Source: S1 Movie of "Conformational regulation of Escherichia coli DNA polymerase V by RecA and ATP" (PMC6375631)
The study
The authors use purified E. coli proteins, not cells, to ask how the RecA subunit and a nucleotide cofactor (ATP, or slowly hydrolysed ATPγS) regulate the error-prone polymerase complex pol V Mut (UmuD′2C plus RecA).

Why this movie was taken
It is the condition without ATPγS in a single-molecule FRET binding assay. Primer/template DNA carrying the donor dye Alexa Fluor 555 (green spots) is tethered to a coated glass coverslip and imaged by TIRF microscopy with 561 nm excitation. Pol V Mut built with the mutant RecA E38K/ΔC17, labelled on RecA with the acceptor dye Alexa Fluor 647 (red), is added; in the described protocol this is 30 s after acquisition starts. Green and red at the same spot would look yellow/orange. Single overlaid field; acquired at 300 ms per frame, displayed at 26 ms per frame. No clock or scale bar is visible in the first and last frames; it is unsure whether the file covers the whole recording.

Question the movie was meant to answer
What happens to the donor and acceptor signals at the DNA spots over time in this condition?

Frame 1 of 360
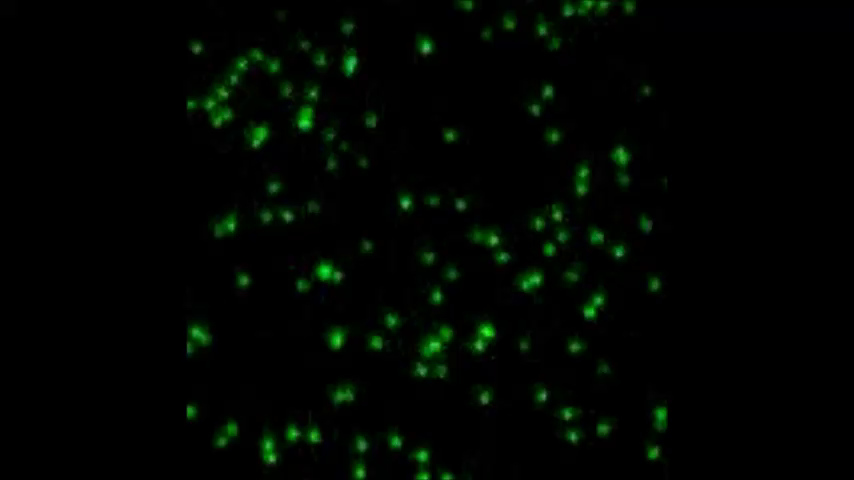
The system here is purified primer/template DNA tethered to glass, awaiting pol V Mut, the error-prone polymerase that *E. coli* uses to copy damaged DNA during the SOS response. UmuD′2C supplies the polymerase, and a RecA subunit, normally acquired from a RecA filament, activates it. Earlier biochemistry showed that pol V Mut needs a bound ATP or ATPγS to hold primer/template DNA stably, and that its own DNA-dependent ATPase activity promotes release (PMC4001326). This run asks whether the complex carrying RecA E38K/ΔC17 can bind without ATPγS. If labelled RecA settles within a few nanometres of the Alexa Fluor 555 on the DNA, energy transfer should dim that donor and raise the Alexa Fluor 647 signal at the same spot.

The DNA now appears unbound: scattered, separate donor spots show where molecules are anchored, with no acceptor signal of their own. If the file begins with the acquisition, the protein has not yet been added, so this is the baseline. Brighter or merged spots probably hold several DNAs too close to resolve. The pale cores of many spots are not evidence of binding: they are as strong in the channel that carries no dye as in the acceptor channel, so they only reflect how the spots are rendered.

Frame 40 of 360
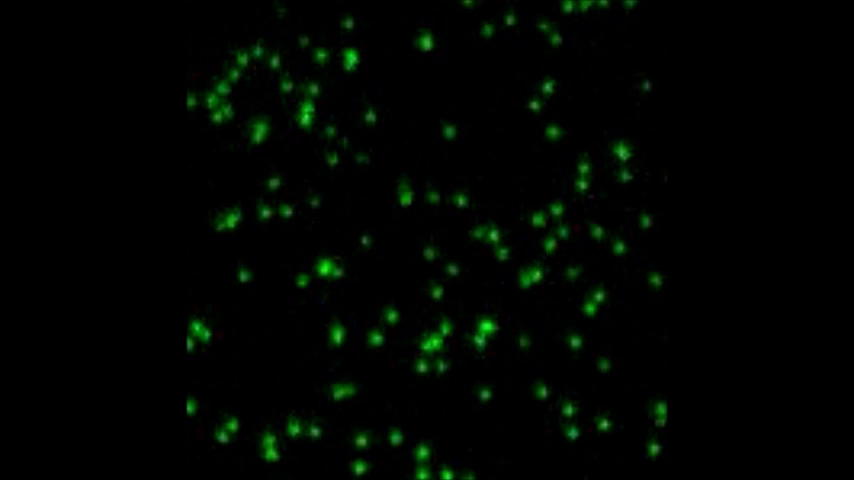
The tethered DNA still looks unbound: nearly all donor spots stay lit, and none shows the lasting paired change expected from FRET, with Alexa Fluor 555 falling as Alexa Fluor 647 rises. If each movie frame is one 300 ms exposure and the file starts with acquisition, only about 12 s have passed, so pol V Mut has probably not been added yet and this stretch serves as the protein-free baseline.

One isolated DNA, at the far left beside the arc of spots, loses its donor signal within about 4 s and does not recover, with no acceptor signal replacing it. Its dye has probably photobleached, though DNA detachment would look the same; binding is a poor explanation. It is the only clear loss among more than a hundred spots. The others flicker without a lasting trend, and their shared shift in the last two exposures is movement of the field, not of the DNA. Their pale cores have not changed since the start and carry no acceptor-specific signal. Faint acceptor-channel specks away from the DNA do not last, so they are no evidence of arriving RecA.

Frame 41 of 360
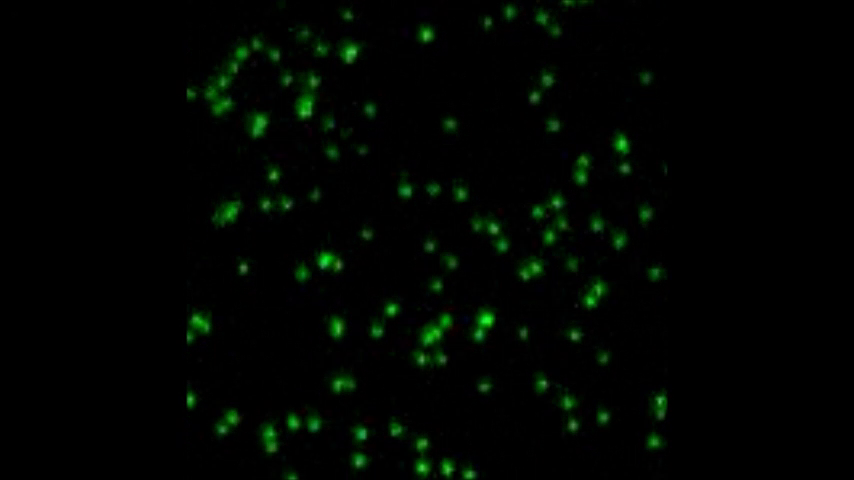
The tethered DNA still shows no binding. Each donor spot inside the field can be matched to the one before, and its small brightness change is within ordinary flicker. The whole array shifts together by about two-thirds of a spot's width in this single frame, continuing a slower movement over the previous two, so the coverslip or stage moved while the DNA stayed anchored. DNAs lost at the upper edge and gained at the lower edge have simply crossed the field boundary; they are not bleaching, being released or newly tethering.

One DNA beside a bright cluster has a slightly acceptor-tinted core, but one exposure without a clear matching donor loss cannot be told from noise. The abrupt shift might come from handling the chamber, but at a nominal 12 s it is no evidence that pol V Mut has arrived. It also means later donor losses must be followed spot by spot, not at fixed positions.

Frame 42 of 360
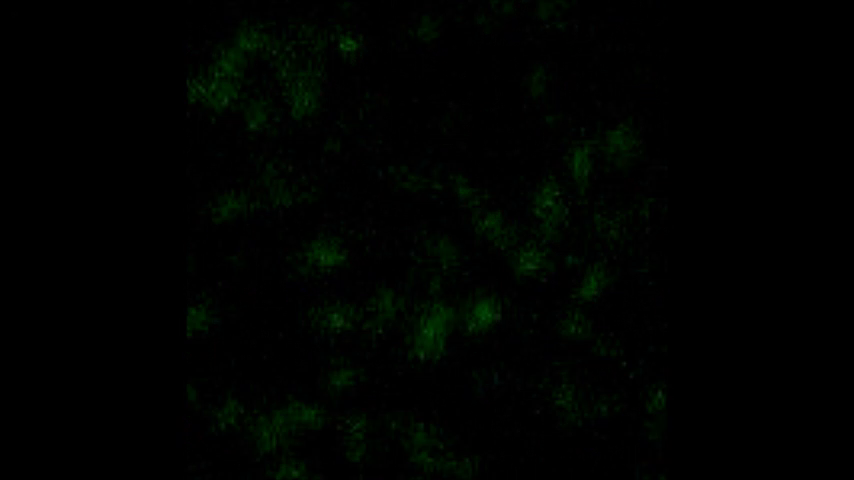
The tethered DNA has probably not changed; the surface has most likely jumped out of focus. Within one exposure, every Alexa Fluor 555 spot dims and spreads: clusters of DNAs persist as broad, faint patches near their former places, while most lone DNAs sink below detection. Binding of pol V Mut would quench donors one by one, leave the surviving spots sharp and raise Alexa Fluor 647 beside each loss, yet no acceptor signal appears. Bleaching or DNA release would also not blur the remaining molecules together.

Coming straight after the abrupt sideways shift, this looks like a physical disturbance of the chamber, possibly the injection of pol V Mut itself. The nominal time is only about 12.3 s against a described 30 s, but the file may be trimmed, so injection cannot be excluded. No binding can be scored until the same DNAs return to focus.

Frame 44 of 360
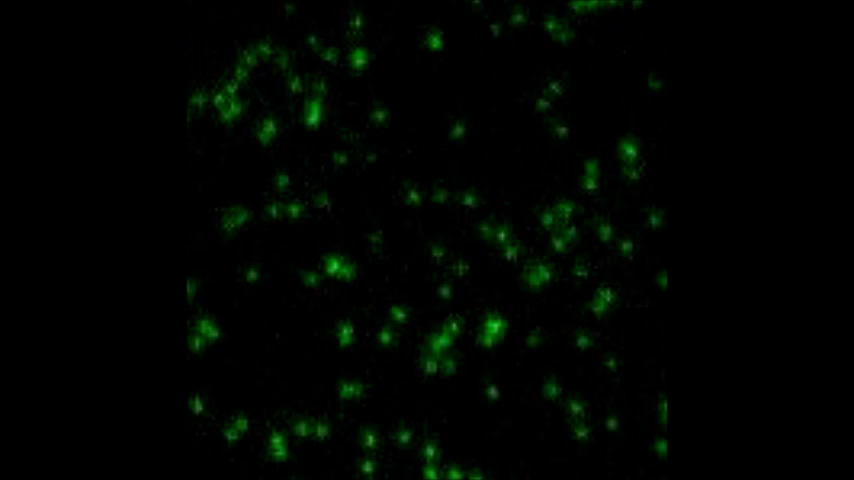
The tethered DNA came through the blur attached and still fluorescent. After one more dim exposure, the donors come part of the way back into focus within a single frame: the arc and the larger clusters reappear in the same arrangement, the broad patches resolve into separate but still softened molecules, and many lone DNAs become detectable again. This supports the loss-of-focus reading. Bleached dyes would not recover together, released DNA would not return to the same pattern, and polymerases would not all dissociate within about 0.3 s. The array also comes back displaced as a unit by nearly two spot-widths, so the coverslip moved again relative to the optics.

No DNA shows convincing energy transfer: every spot recovers its donor, and none gains an acceptor signal of its own. If the disturbance was the injection, pol V Mut may now be present and the binding test may have begun, but nothing here shows RecA's arrival directly, and one partly blurred exposure cannot exclude brief or rare binding.

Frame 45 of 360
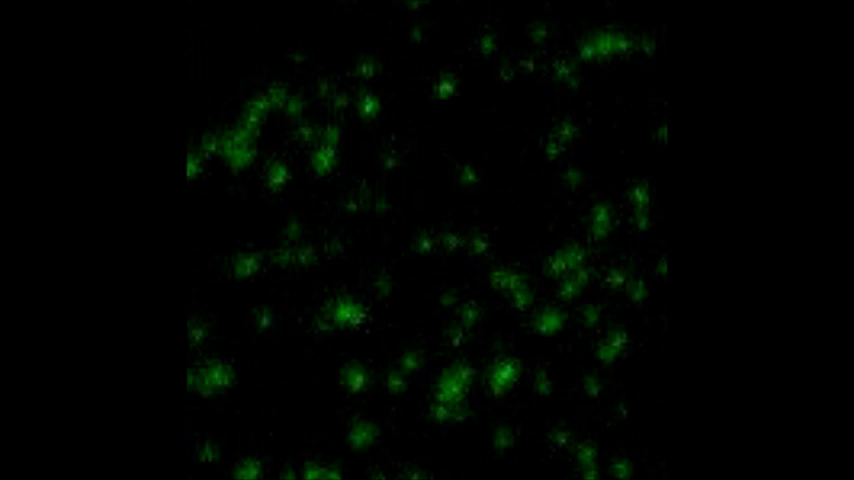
The DNA is still anchored and shows no sign of pol V Mut binding, but the disturbance is not over. The whole array jumps about four spot-widths in one exposure, keeping its arrangement. DNAs along the lower edge leave the field, and the elongated cluster at the upper edge comes fully into view, so these are not losses or new tetherings. The donor spots also soften further, with neighbouring DNAs in the arc and central clusters merging, as expected from partial defocus or movement during the exposure. The previous, partly refocused frame was therefore not the end of the disturbance.

The pale cores of many spots weaken as their donors spread, including the one on the lone DNA below the bright central pair. Departing RecA should let the donor brighten, but that spot dims too, so defocus alone explains it. If injection is shaking the chamber, RecA may be arriving, but this exposure cannot test binding.

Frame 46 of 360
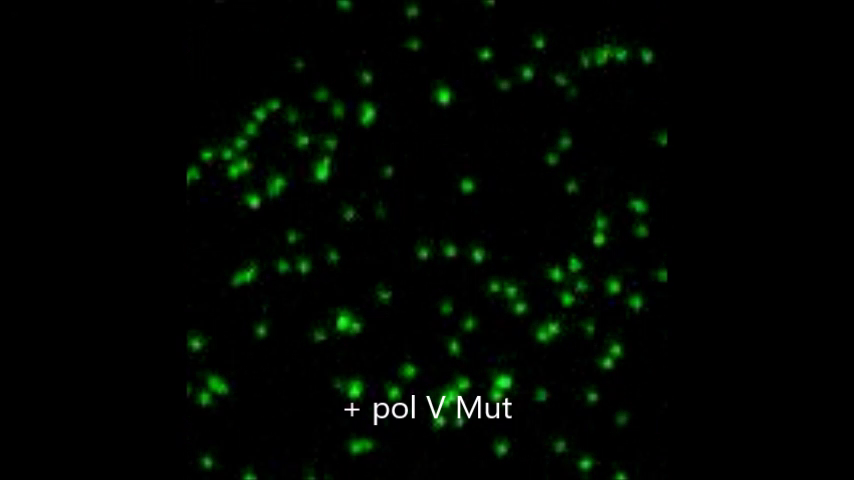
The on-screen label now marks pol V Mut as added, so the binding test is probably under way and the preceding shifts and blur were most likely caused by the injection. The DNA has survived it: the array returns to focus in one exposure, and the arc and central clusters resolve again into separate donor spots in the same arrangement, moved by just under a spot's width as a unit. Of about 60 donors that can be followed from before the disturbance, all but one are still there. Addition at a nominal 13.5 s, not 30 s, suggests that the file is trimmed or the protocol timing approximate.

Arriving RecA does not visibly engage most DNAs. Alexa Fluor 555 stays bright, and no spot gains an acceptor signal of its own. Faint acceptor-tinted flecks border the arc and the upper elongated cluster, but no clear donor loss accompanies them. One bright donor just below the arc has no counterpart in the blurred exposure or before the disturbance; it is probably labelled DNA or debris stirred up by the injection, since RecA binding should dim a donor. One sharp exposure cannot exclude slow or brief binding.

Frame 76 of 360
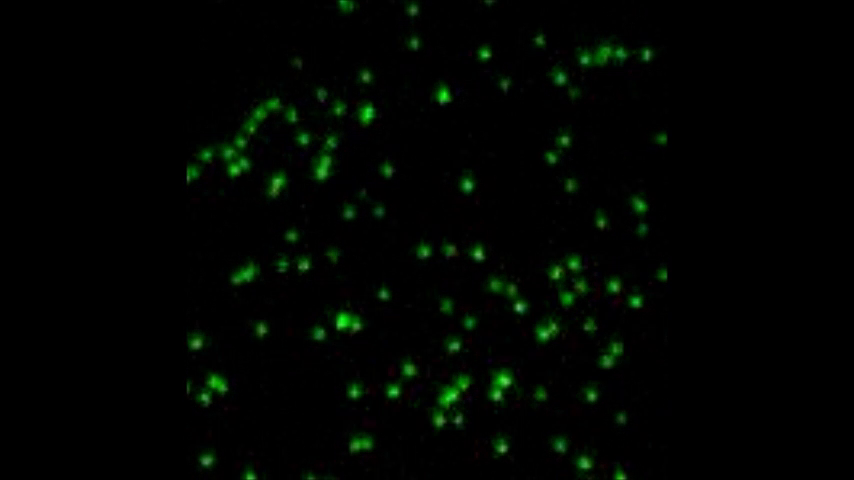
Pol V Mut has now had about 9 s at the nominal frame rate to find the DNA, and without ATPγS it forms no lasting complex that this assay can detect. With the injection disturbance over, nearly all donors stay lit in register, so the same molecules can be followed.

Two anchored DNAs go dark for good, each in a single step: one beneath the upper elongated cluster midway, and the lower member of a vertical pair last. A brighter spot near the lower middle drops to a dimmer level and stays there, as if one of several dyes had been lost. No acceptor signal replaces any of these losses, so photobleaching, or DNA loss, is likelier than RecA binding. The bright donor below the arc was a different case: it is gone one exposure after it appeared, and another flashes up for about 1 s to the left of the central clusters. Neither site held a donor before, so these are probably loose labelled DNA or debris touching the glass, not anchored DNA bleaching.

The right-hand DNA of the mid-field row of three dims with a slight acceptor tint, then brightens again. A brief visit is possible, but the change is close to flicker. Faint acceptor flecks away from DNA may be labelled RecA passing near the glass, though noise would look similar.

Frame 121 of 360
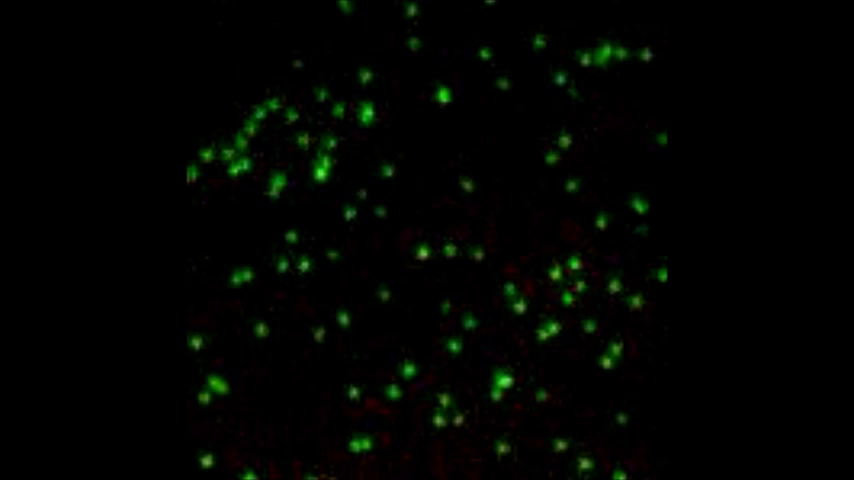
Without ATPγS, pol V Mut still forms no lasting FRET-detectable complex with the DNA, although its labelled RecA is probably now near the glass. From about midway, a faint, patchy Alexa Fluor 647 haze builds in the lower and right-hand field. Its patches shift between DNA spots instead of settling on them, as expected for RecA diffusing or sticking briefly to the surface, though background noise could contribute.

Donor loss continues in steps. The left DNA of the short chain below the mid-field row goes dark early. Around midway a lone DNA near the lower right goes dark and the elongated lower-central cluster loses its upper end; late on, that cluster shrinks to one dim spot, while the bright pair to its upper left falls to a single spot. No matching acceptor rise follows, so bleaching or DNA loss remains likelier than binding.

The right-hand DNA of the mid-field row vanishes for an instant and returns dimmer, probably by blinking. Most remaining cores gain a little acceptor signal together as the haze arrives, without their donors dimming, which points to added background; weak or brief FRET cannot be excluded.

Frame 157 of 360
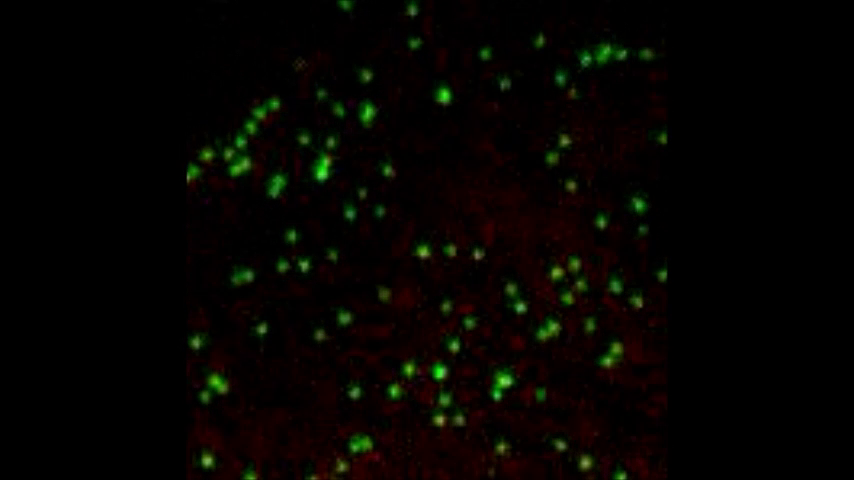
Labelled RecA keeps accumulating near the glass, yet most DNAs still carry no stable pol V Mut about 33 s after addition. The Alexa Fluor 647 haze thickens steeply from the lower, central and right-hand field toward the left and top, outside the DNA spots. Free or weakly surface-stuck protein fits better than recruitment to DNA. The acceptor tint of the DNA spots grows with it, on nearly all of them at once, while their donors hold steady, so haze explains most of that tint.

Three lone DNAs go dark and stay so: one above the mid-field row and one near the lower right early on, one beside the arc late. No acceptor replaces them, which favours bleaching or DNA loss. One donor right of the bright lower cluster shows a strong acceptor tint for an exposure or two, then loses it; its donor does not dim, so this is closer to noise than to a RecA visit.

Two donors appear where none was lit. One near the lower edge persists. The other lights up in the last exposure in the lower-central field, more than two spot-widths from the end that the elongated cluster lost and nearly twice as bright as a typical lone DNA. It is therefore not that DNA recovering; a labelled DNA landing on the glass, or another DNA's long-dark dye switching on, could explain it.

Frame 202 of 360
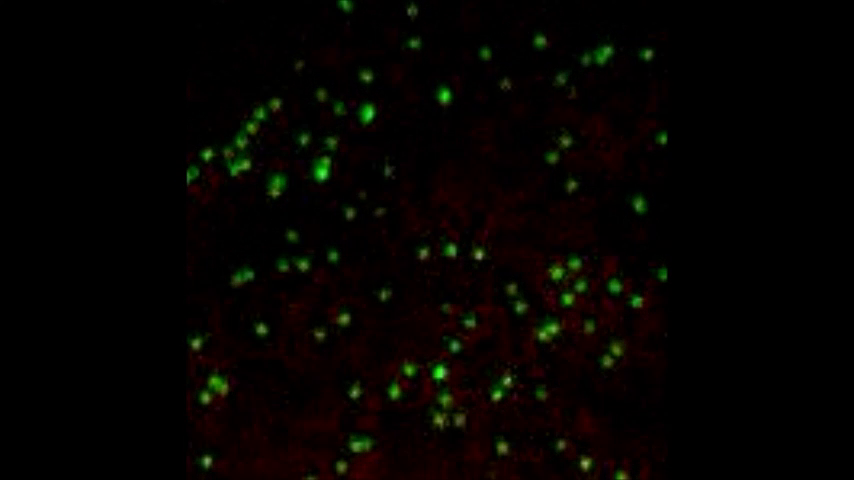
Without ATPγS, most DNAs still carry no stable pol V Mut at about 47 s after addition, even though its labelled RecA can reach the glass. About midway, one compact Alexa Fluor 647 spot appears right of the bright upper-central DNA, where no donor is visible, and is gone after about 2 s. This is probably labelled RecA sticking briefly to the surface and excited directly, not bound to visible DNA. The patchy haze no longer clearly thickens, so surface sticking and release may be near balance.

Donors keep disappearing in steps. The upper-right cluster loses its right-hand member early, and two lone DNAs near the right edge go dark around midway. Late on, the bright lower cluster abruptly drops to two dim spots. No acceptor rise accompanies these losses, favouring photobleaching or DNA loss over RecA binding. One member of the left-hand pair goes dark for about 4 s and comes back, also without acceptor signal, so probably a long blink. Several lone donors look fainter and acceptor-tinted, but the tint is strongest where the haze is densest; weak FRET cannot be excluded, but haze explains most of it.

The bright lower-central donor that lit up at the end of the last interval stays on at a constant level throughout.

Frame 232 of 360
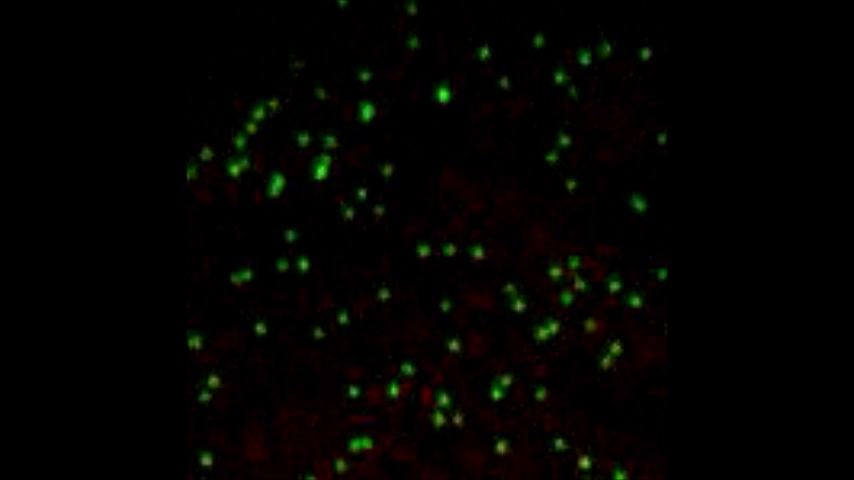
Without ATPγS, pol V Mut still forms no lasting FRET-detectable complex with the DNA about 56 s after addition, and its labelled RecA now seems scarcer near the glass. The Alexa Fluor 647 haze thins over the second half of this interval, perhaps because RecA bleaches or leaves the surface faster than it arrives. Several DNA spots lose their warm tint as it fades, supporting haze as one source of that tint.

Donor loss continues in steps. The lower-left cluster loses its bright member early, and a lone DNA below the mid-field row soon follows. The lower-central donor that lit up earlier stays bright for roughly 20 s, then vanishes abruptly. An acceptor patch lies nearby at the end, but beside its former position, so it does not show FRET. Bleaching, blinking or DNA loss fits better.

One faint DNA right of the large left-hand clusters brightens and stays lit. Dye recovery could explain this; RecA release is possible, but no acceptor signal preceded it.

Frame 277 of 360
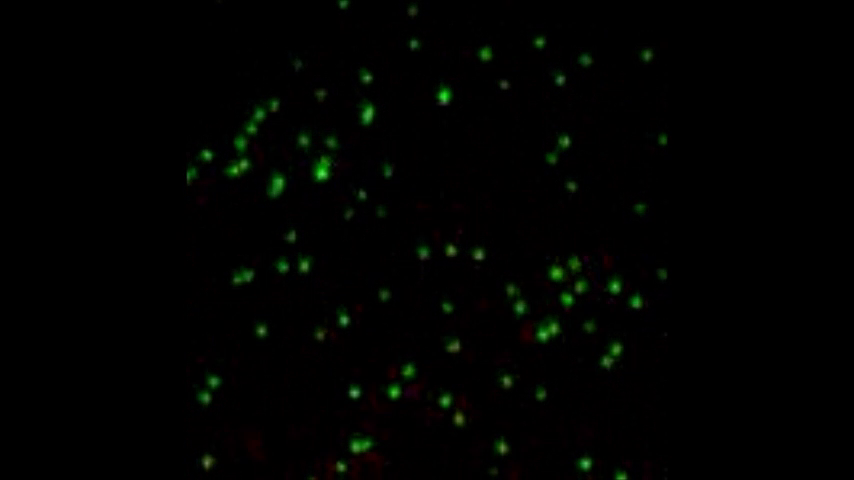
Pol V Mut still forms no lasting FRET-detectable complex without ATPγS, about 69 s after addition, while the pool of visible labelled RecA near the glass keeps shrinking. The Alexa Fluor 647 haze clears from most of the field, leaving shifting patches mainly in the lower field and beside the right-hand cluster. Acceptor bleaching or net loss from the surface could explain this, and bleached RecA could bind unseen by FRET. Several DNAs, including those in the arc, lose their acceptor tint alongside the haze, again favouring background over energy transfer.

Donors continue to drop out singly. Around midway, the right-hand DNA of the upper-right pair and a lone DNA near the lower right disappear; later, the left-edge DNA and the bright member of the lower pair follow. The large right-hand spot dims sharply at the end, as if one of several dyes had failed. No acceptor replaces these signals, so bleaching or DNA loss remains likelier.

In a lower-central pair of tinted DNAs, the left one vanishes in a single step from full donor brightness, as bleaching would. Its fainter right-hand neighbour survives and keeps its acceptor tint after the haze around it has thinned, as does a DNA near the lower-left corner. Weak energy transfer is possible there, but neither donor falls to match.

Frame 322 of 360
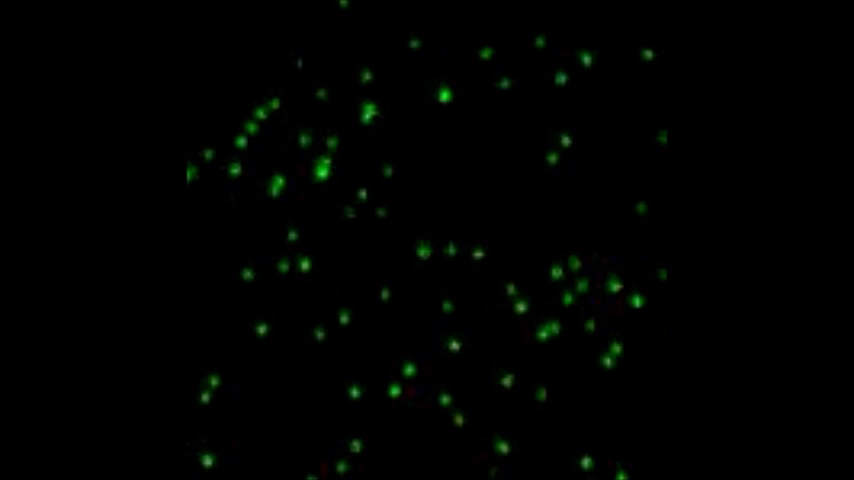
Without ATPγS, pol V Mut still holds no DNA in a lasting FRET-detectable complex about 83 s after addition, and visible labelled RecA has almost gone from the glass. The Alexa Fluor 647 haze fades over the first half of the interval, leaving a few weak patches beside the lower-central and right-hand DNAs. Acceptor bleaching or net loss from the surface could explain this, so late binding by dark RecA would be missed.

Donors keep failing singly. The lower-left bright cluster and the top-edge DNA lose signal first, then one member each of two left-hand pairs, and later a lone DNA on the right. No acceptor rise replaces them, favouring bleaching or DNA loss.

The left DNA of the mid-field row brightens by about a third, but its acceptor signal stays within the scatter of the other spots, so this is donor flicker. The DNA near the lower-left corner is more suggestive: it holds an acceptor signal above the rest, with no haze around it, then loses it within a few seconds around 87 s while its donor rises by some 15%. Weak FRET ending through release or acceptor bleaching would look like this, but the donor change is small and within that spot's own flicker.

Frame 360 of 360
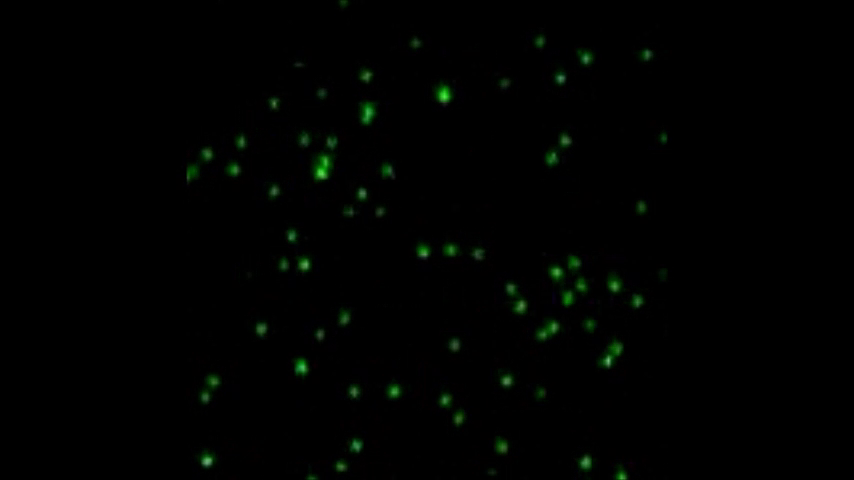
Without ATPγS, pol V Mut has formed no lasting FRET-detectable complex with the DNA by the end of the movie, about 94 s after addition. Almost no labelled RecA remains visible; a faint Alexa Fluor 647 patch beside a lower-central DNA is the last trace, so late binding by dark RecA would be missed.

Donors fail one after another: the two middle DNAs of the arc go dark in turn, several lone DNAs vanish, and the large left-hand cluster abruptly drops to one dim spot. No acceptor rise accompanies these losses, favouring bleaching or DNA loss.

One right-hand DNA disappears for about 6 s and returns bright, without acceptor signal, so probably a long blink. A bright donor appears in the lower left in the last two exposures, where none had been lit since addition, by DNA landing or dye recovery. The lower-central DNA that had kept an acceptor tint loses it early, yet its donor stays at the same level, which argues against strong energy transfer there and leaves only weak FRET or lingering background.

The result fits a nucleotide requirement for stable binding, but needs comparison with the ATPγS run.

